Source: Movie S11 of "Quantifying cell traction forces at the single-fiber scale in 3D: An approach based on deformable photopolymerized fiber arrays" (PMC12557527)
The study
The authors print arrays of suspended, deformable hydrogel fibers by two-photon polymerization, seed cells on them, segment the fibers in 3D and compute cell forces from fiber deflection, with no stress-free reference image.

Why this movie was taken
It is one of a set comparing cell types, fiber stiffness and spacing. Here a human umbilical vein endothelial cell (HUVEC, Lifeact-GFP, labels actin) is on two orthogonal layers of fibronectin-coated, far-red-labelled fibers (length 80 µm, lateral spacing 10 µm, layers 10 µm apart, exposure 700 µs, midpoint stiffness 8.3 nN/µm). The views are reconstructions: cell in cyan, fibers coloured by value. Left: deflection map (0 to 6 µm). Right: force density map (0 to 6 nN/µm). Each has a small maximum projection at the outer edge, a larger top view and a side view below. Forces along the fiber axis are not computed. Bottom: contractility (summed force, nN) against time; total 9 h. No scale bar.

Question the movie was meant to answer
How do the cell's shape, its contacts with the two fiber layers, and the location and size of fiber deflections and forces change over time?

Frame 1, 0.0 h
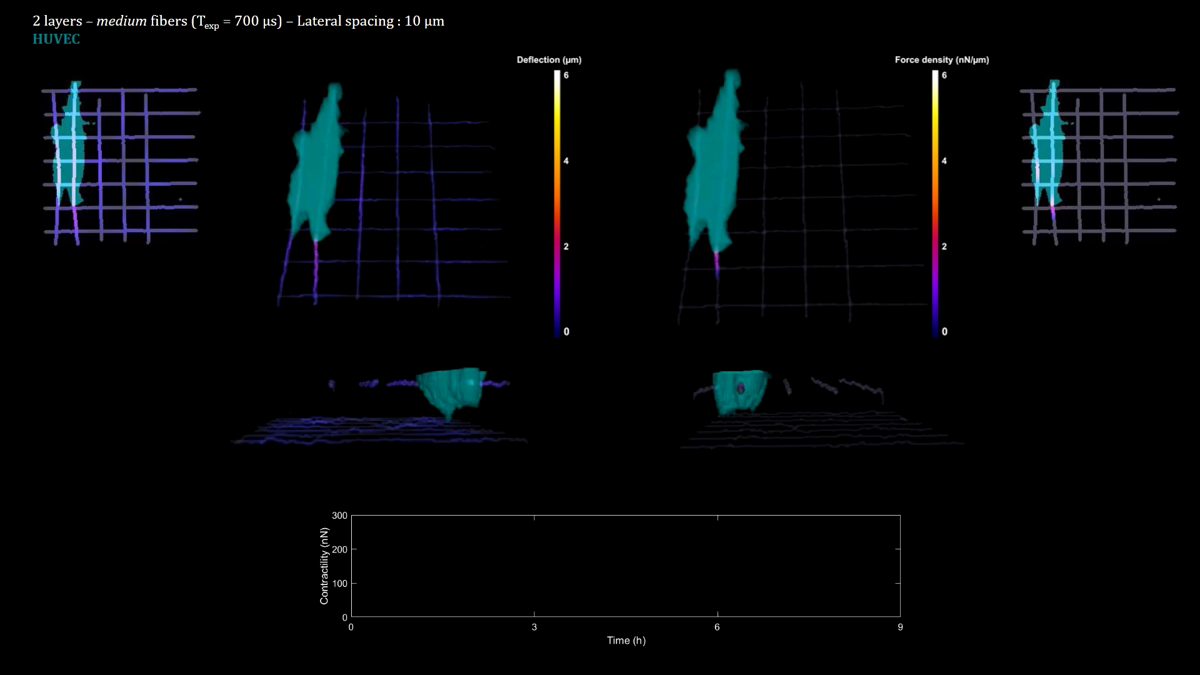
A single endothelial cell is gripping a small suspended scaffold, and the bending of the fibers reports how hard it pulls. HUVECs on fibronectin adhere predominantly through integrin α5β1, with a minor contribution from αvβ3 (PMC2636874). These adhesions connect to actin bundles, which myosin II tensions, so contraction inside the cell should draw its anchorage points together. Lifeact-GFP labels actin, but here it is rendered as a surface that gives the cell's shape and hides individual stress fibers. The experiment asks how this cell shares its grip and load between two crossed layers over 9 h; pull directed along a fiber goes uncounted.

The cell is already spread and polarized, stretched over about five fiber spacings (roughly 50 µm) along two neighbouring upper-layer fibers. It appears to enclose at least one of them, which emerges from its end in the side view. The two fibers lie closer together beneath the cell than beyond it, as expected if it pinches them inward. Deflection and force density are raised along the gripped segments and just past one cell end, while the unoccupied fibers carry almost no force. The cell's underside bulges down to or near the lower layer, but those fibers show no clear load, so any contact there is probably weak or new. The contractility trace has yet to begin.

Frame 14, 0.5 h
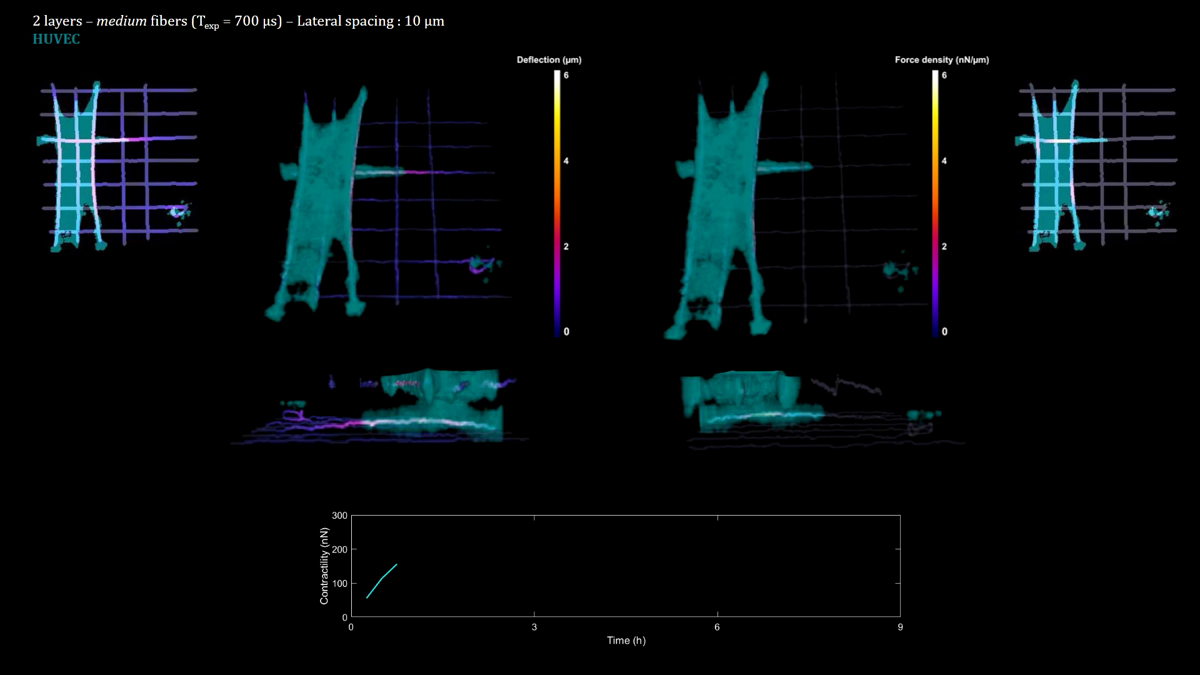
The endothelial cell is recruiting more of the scaffold and pulling harder as it does so. It first spreads onto a third upper fiber and sends arms along all three. The sheet then fills in between two of these arms, while the free edges between other gripped fibers stay concave, as expected for an actomyosin cortex under tension. The outer fibers bow inward beneath the cell, so the pinching seen earlier now spans three fibers.

The underside bulge has become a real second grip: it narrows to a foot on one lower fiber, then spreads both ways along it. That fiber arches upward toward the cell body, carrying some of the strongest deflection and force, so the cell is drawing the two layers together. This supports the earlier reading of a weak or new contact.

Contractility climbs from about 55 to 155 nN by roughly 0.75 h on the plot's clock. New integrin adhesions loaded by myosin II probably explain the rise, though neither is labelled.

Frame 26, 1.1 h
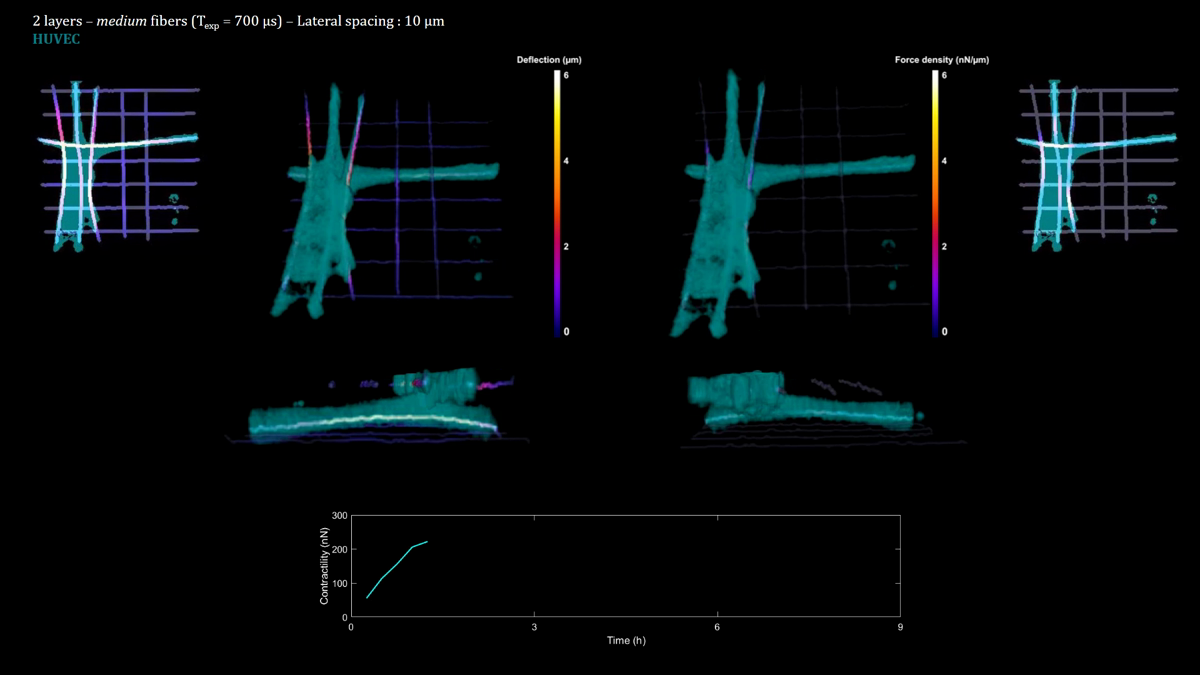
The endothelial cell is shifting from a broad sheet to a branched shape, committing to the lower layer while trimming its upper grip. The lower arm advances quickly along its fiber and has nearly reached the far end by 0.8 h; it then thickens, with a tapered web of cell joining it to the body. Its fiber now arches upward and also bows sideways toward the cell's main mass, so this grip is pulled in both directions.

On the upper layer, the sheet beyond the crossing gives way to separate arms. One outer arm lengthens and then withdraws, while the middle arm shortens and regrows to its fiber's end. At the opposite end, another outer arm pulls back. The outer fibers pinch inward more tightly; their newly bared stretches are deflected but carry little force density, as expected for passive bending beyond the grip.

Contractility reaches about 205, then 220 nN, slowing at the end. Local adhesion release and Rac-driven actin growth probably underlie the arm exchange, with total tension maintained by the remaining anchors.

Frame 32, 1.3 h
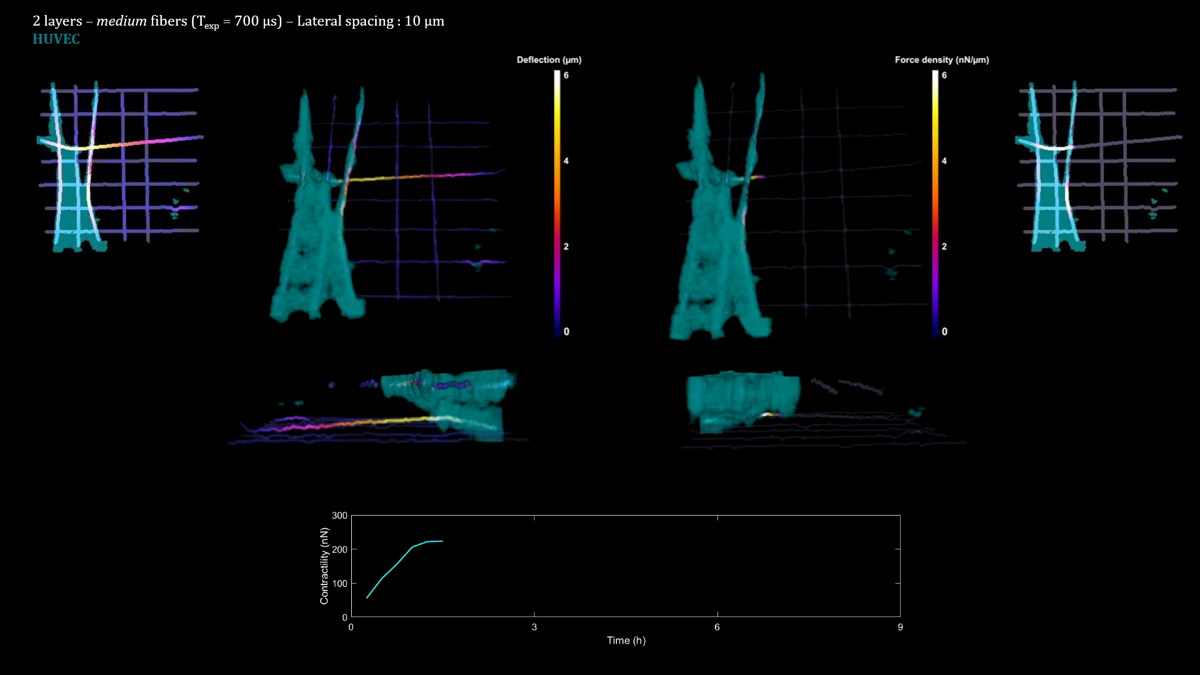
The endothelial cell abandons its long lower arm and rebuilds its grip along the upper layer, without losing total pull. About 40 µm of arm disappears within one step of roughly 15 min, so the earlier "committing to the lower layer" was premature: this was a transient extension. A short foot and a stub on the opposite side still hold the same lower fiber. Its bared length stays deflected, fading toward the far end, while force density is high only beside the foot. The cell therefore still loads this fiber locally and the rest bends passively.

On the upper layer, the middle arm withdraws as both outer arms advance. At the opposite end, the withdrawn outer arm has regrown, and the cell again spans three fibers with concave edges between them.

Contractility levels off near 220 nN, so force does not simply track arm length. Probably adhesions along the arm released and myosin helped retract it, while new upper anchors took up tension.

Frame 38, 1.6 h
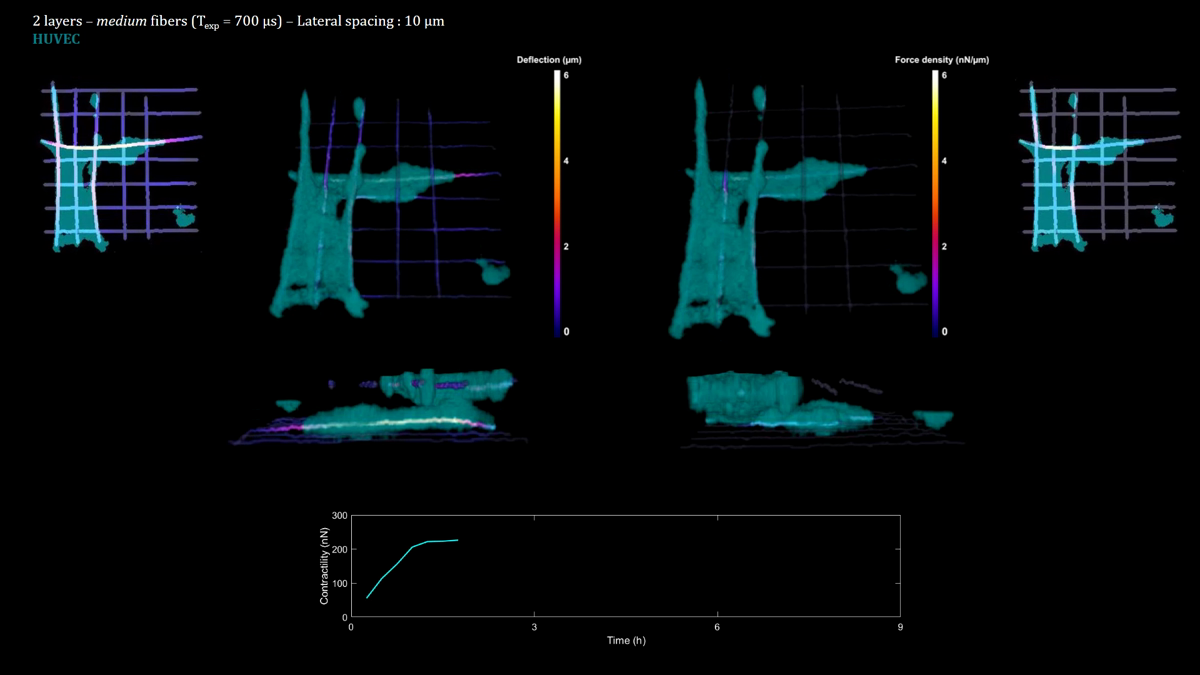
The endothelial cell swaps anchors again, giving up an upper arm and regrowing its lower grip. Within one 15 min step the lower arm reaches about 30 µm beyond the upper grip along the same arched fiber, shorter than its predecessor but now a broad sheet that also spans the neighbouring lower fiber. The 1.3 h reading of an abandoned arm was therefore too strong: the cell released that track only briefly, or left behind an arm too thin to render. The retained foot probably let Rac-driven actin growth restart on a fibronectin track already in place.

Meanwhile one outer upper arm pulls back to near the crossing, leaving an isolated piece near the fiber's end, either a torn-off fragment or a tip on an unseen tether. The opposite outer arm persists.

Deflection extends along the lower fiber, but its force density peaks between the gripped upper fibers, so the new arm's outer part probably pulls weakly across it. Contractility stays near 225 nN, again showing load passed between anchors. A separate body enlarging on the lower layer covers only about 40 µm², so it may be debris or a fragment rather than a whole second cell.

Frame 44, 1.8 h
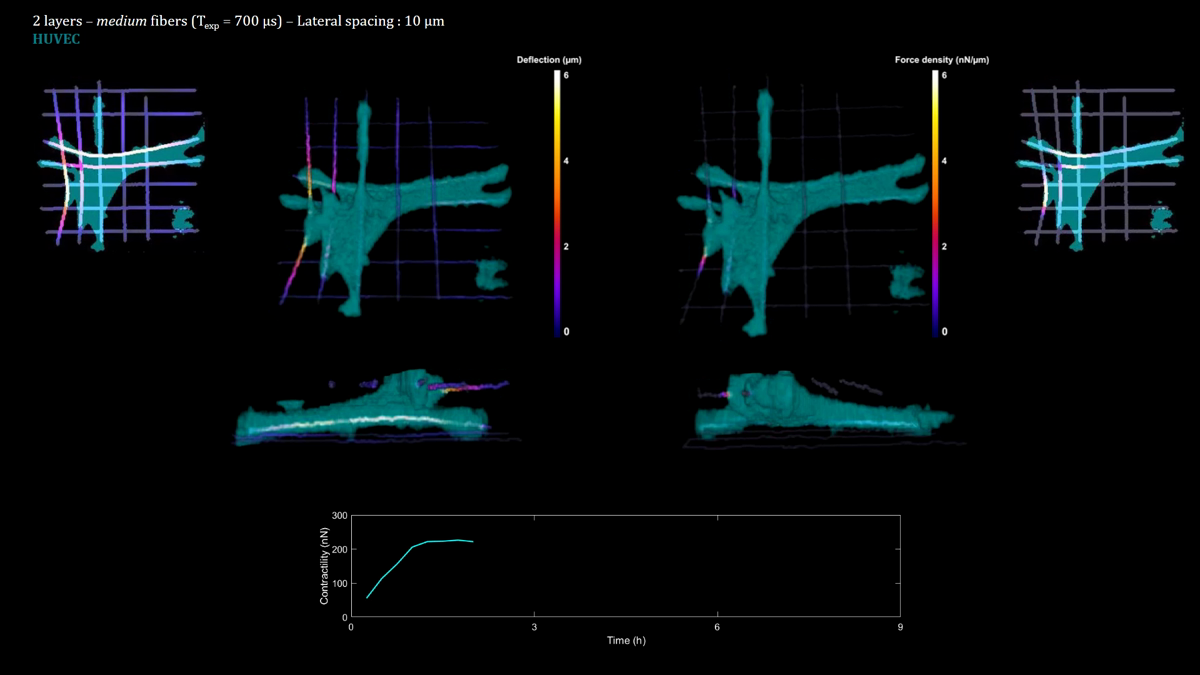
The endothelial cell is shifting its weight from one side of the scaffold to the other and now truly invests in both layers. It strips off most of the outer upper fiber it had covered end to end, keeping only a short central grip. That fiber bows sharply inward, with force density concentrated beside the grip while the bared ends mostly bend passively, so a small remaining anchor can still carry high load.

On the opposite side, the withdrawn upper arm is continuous again to its fiber's end. This favours a thin unseen tether over a torn-off fragment at 1.6 h, though regrowth could have rejoined a fragment.

The lower sheet extends to the far ends of two lower fibers, ending in a fork, and sends two shorter arms the other way. The longer-held lower fiber now bows about 7 µm sideways toward the cell body, nearly twice as far as at 1.6 h, with strong force density near the upper crossings. A smooth concave edge now links layers, as expected of a contractile actin cortex strung between anchors.

Contractility dips only slightly, to about 222 nN, so the lower grip probably takes up most of the load released above.

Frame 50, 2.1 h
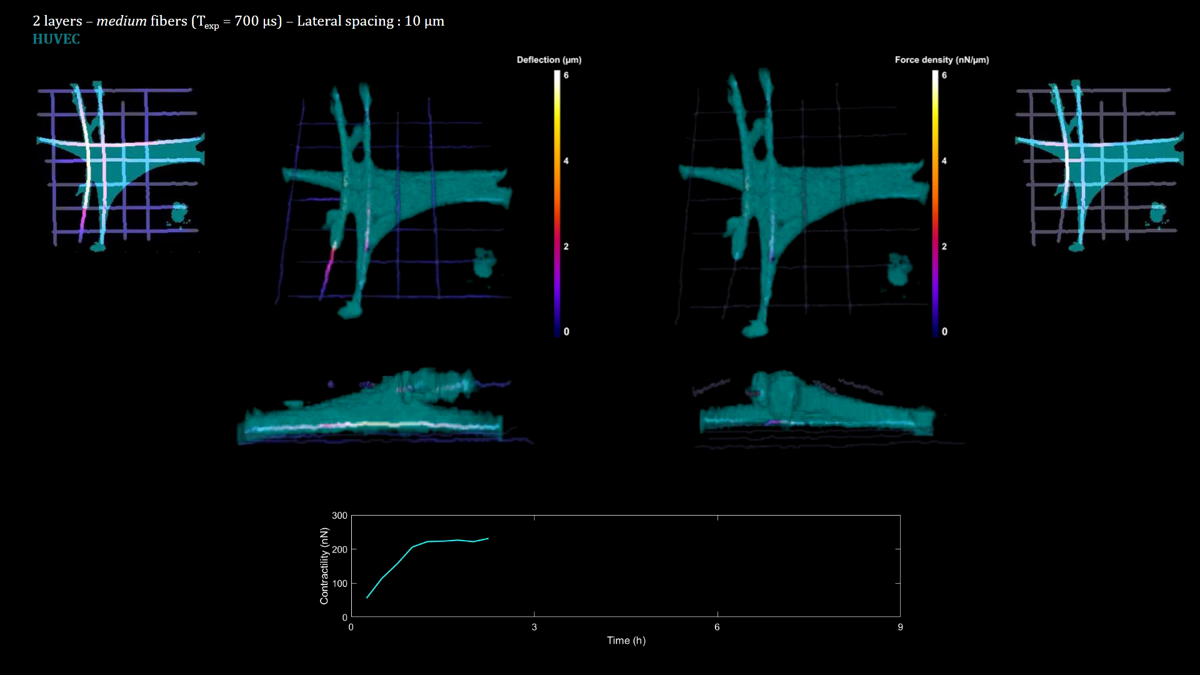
The endothelial cell completes its sideways shift: it lets go of the outermost upper fiber and concentrates its upper grip on two neighbours. The released fiber springs back nearly straight and loses its deflection signal, so its strong bow was elastic and needed the cell's pull. The small remaining anchor noted at 1.8 h was heavily loaded but short-lived, probably failing or disassembling under tension.

The cell meanwhile extends along the next upper fiber, covering its previously bare side to the end, while the already occupied fiber stays covered. Both bow the same way, toward the sheet on the lower layer, and the nearer-to-release one bows more; a bridge and an open gap lie between their arms. The long lower-layer sheet therefore probably supplies much of the sideways pull.

On the lower layer, one short arm lengthens to its fiber's far end as its neighbour withdraws, giving the cell a cross shape. The strongly bowed lower fiber relaxes from about 7 to 3 µm. Force density is now highest on the more bowed upper fiber, near where it crosses the lower grip, and is moderate on the lower fiber and where the concave edge meets the other upper fiber.

Contractility rises slightly to about 230 nN, so load has moved from the lower fiber and the lost anchor onto this upper one.

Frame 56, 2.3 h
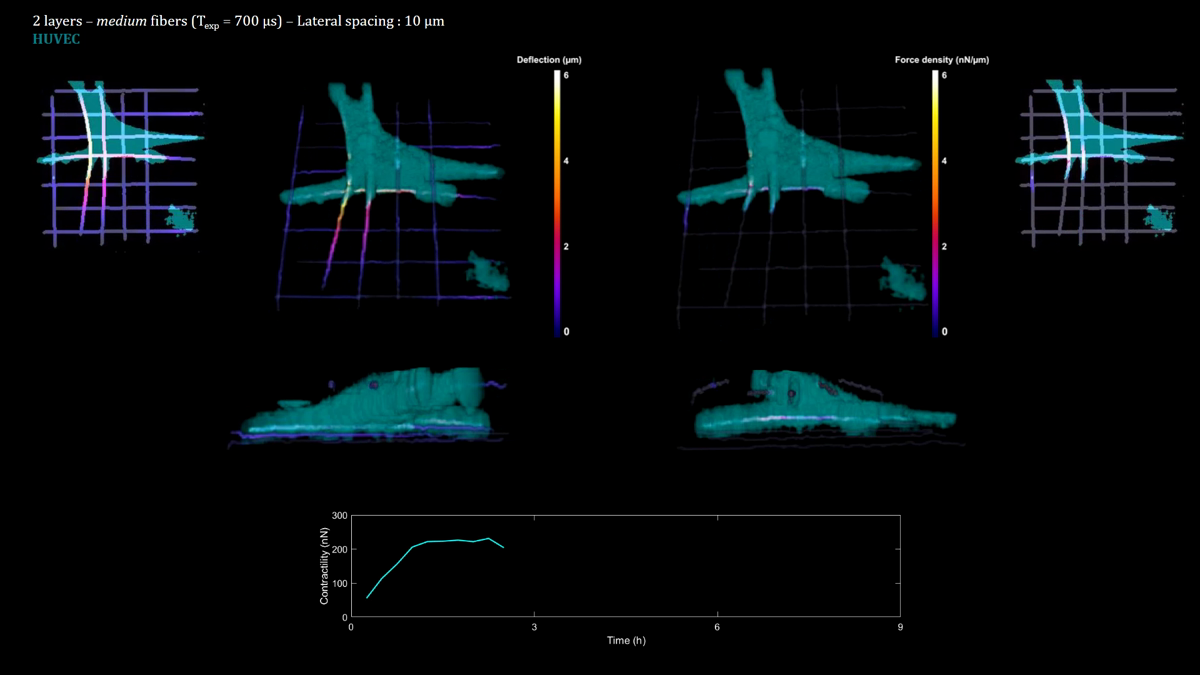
The endothelial cell withdraws from half of the scaffold and gathers its body on the other side of the crossing, this time at some cost in total pull. Within one step, it retracts its long arm along one upper fiber and the shorter grip beside it, leaving two tapered stubs. Beyond these stubs the bared fibers stay deflected with little force density, so they are bent from the remaining grip. At the opposite end, the gap between the two upper arms fills into a continuous sheet, and the large concave edge linking the layers now lies on that side.

On the lower layer, the arm that passes beneath the released outermost upper fiber shifts to the neighbouring lower fiber, which bows toward the sheet and carries strong load where it crosses the first gripped upper fiber, while the previously bowed fiber relaxes. The outermost upper fiber gains faint force beside this arm, and a third upper fiber gains modest force under the sheet.

Contractility falls from about 230 to 205 nN, the first clear drop, so load transfer between anchors was incomplete. Adhesion release with RhoA-driven retraction is a probable cause, though uncounted axial pull could hide some compensation.

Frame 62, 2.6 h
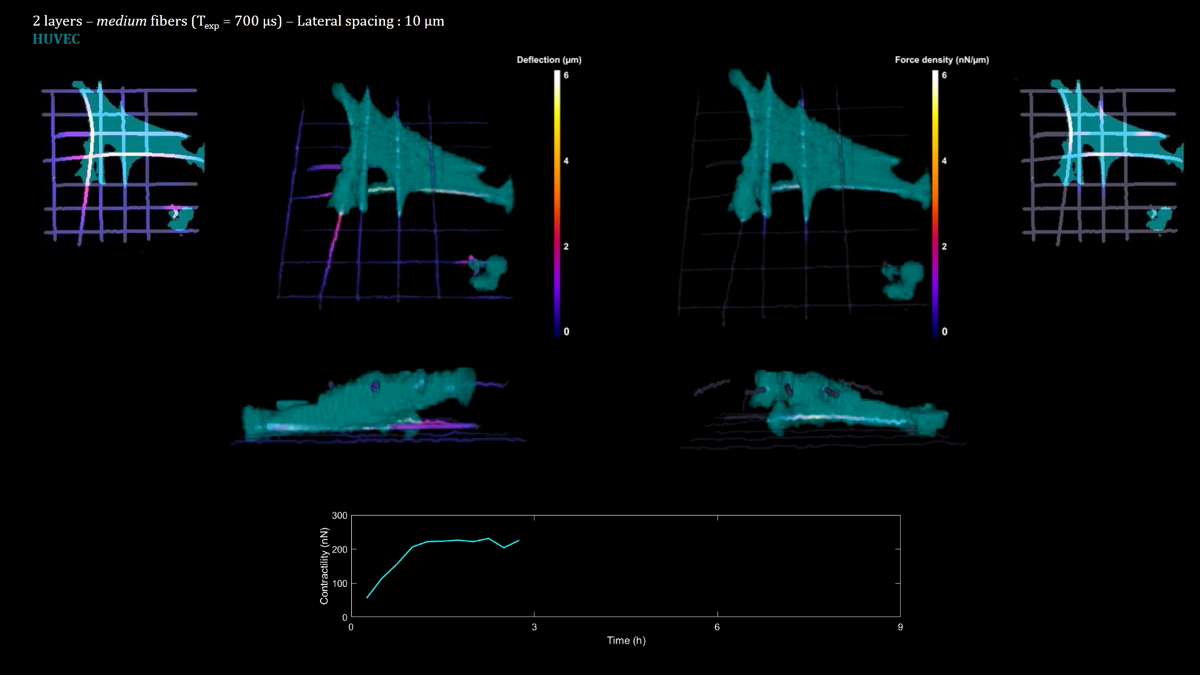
The endothelial cell regains its lost pull by rearranging its anchors, so the drop at 2.3 h was a brief shortfall during load transfer. Within one step it strips its arm from one side of the lower layer and extends the opposite arm to the far end of its fiber, finishing in a flared tip. The vacated stretch of that fiber remains deflected with little force density, fading outward, so it is bent passively from the remaining grip.

On the upper layer, the two stubs regrow into arms and a new arm grows along the third fiber. A concave arch opens between the second and third arms, as expected for a tensed actin edge strung between anchors. The first fiber stays strongly bowed while the second straightens, probably because pull from both sides now balances on it. Force density on the lower fiber peaks beneath this arch.

Contractility recovers from about 205 to 227 nN, probably as new adhesions mature under myosin tension. Beside the separate body, one fiber's trace kinks toward it but carries almost no force density; this is probably a tracing error and gives no evidence that the body pulls.

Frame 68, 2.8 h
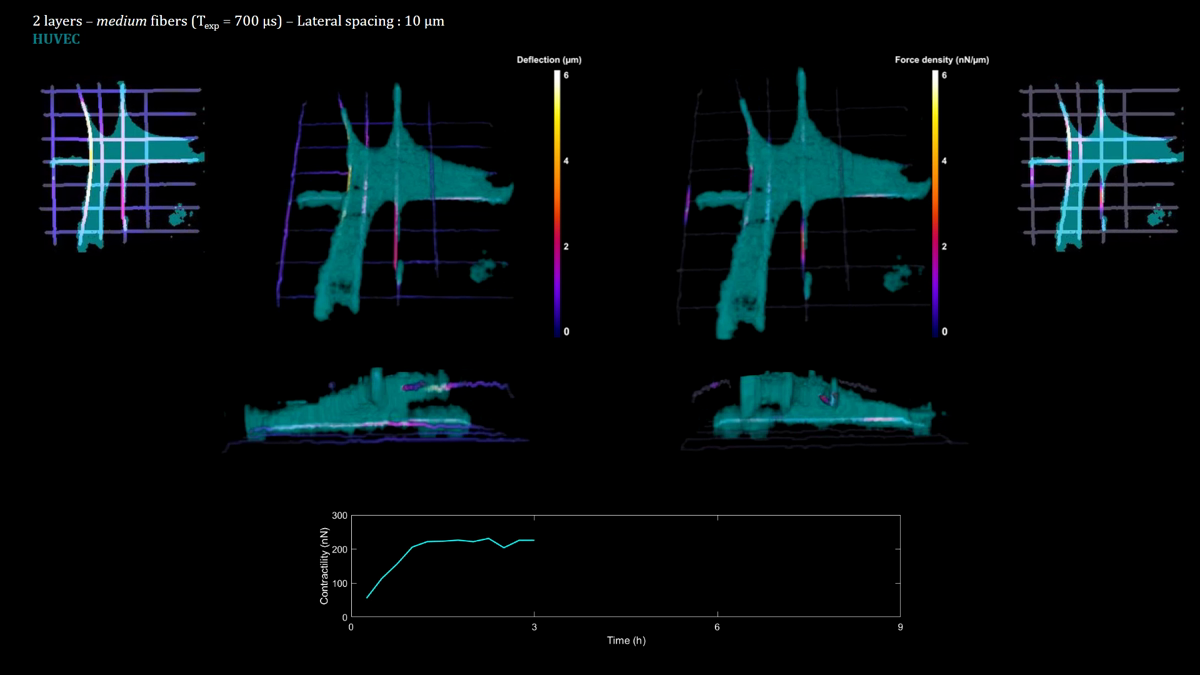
The endothelial cell moves its bulk back across the crossing and restores a four-armed shape at almost constant total pull. One arm runs to the far end of the first and second upper fibers, and the cell spans the gap between them as a broad ribbon with a concave tip. The concave arch seen at 2.6 h has filled in. On the opposite side, the sheet thins to a narrow arm on the first fiber, bares the second, and lengthens along the third.

On the lower layer, the long arm persists while a new one extends the other way to the outermost upper fiber. That fiber regains deflection and local force density near the meeting point, more strongly than under the 2.3 h arm, suggesting that the cell has anchored there again.

The third fiber carries strong force between a stub and an isolated piece, probably through a thin, largely unrendered strand, again favouring a tether.

Contractility stays near 227 nN, so this larger rearrangement transferred load without the 2.3 h shortfall, probably because new adhesions engaged as old ones released.

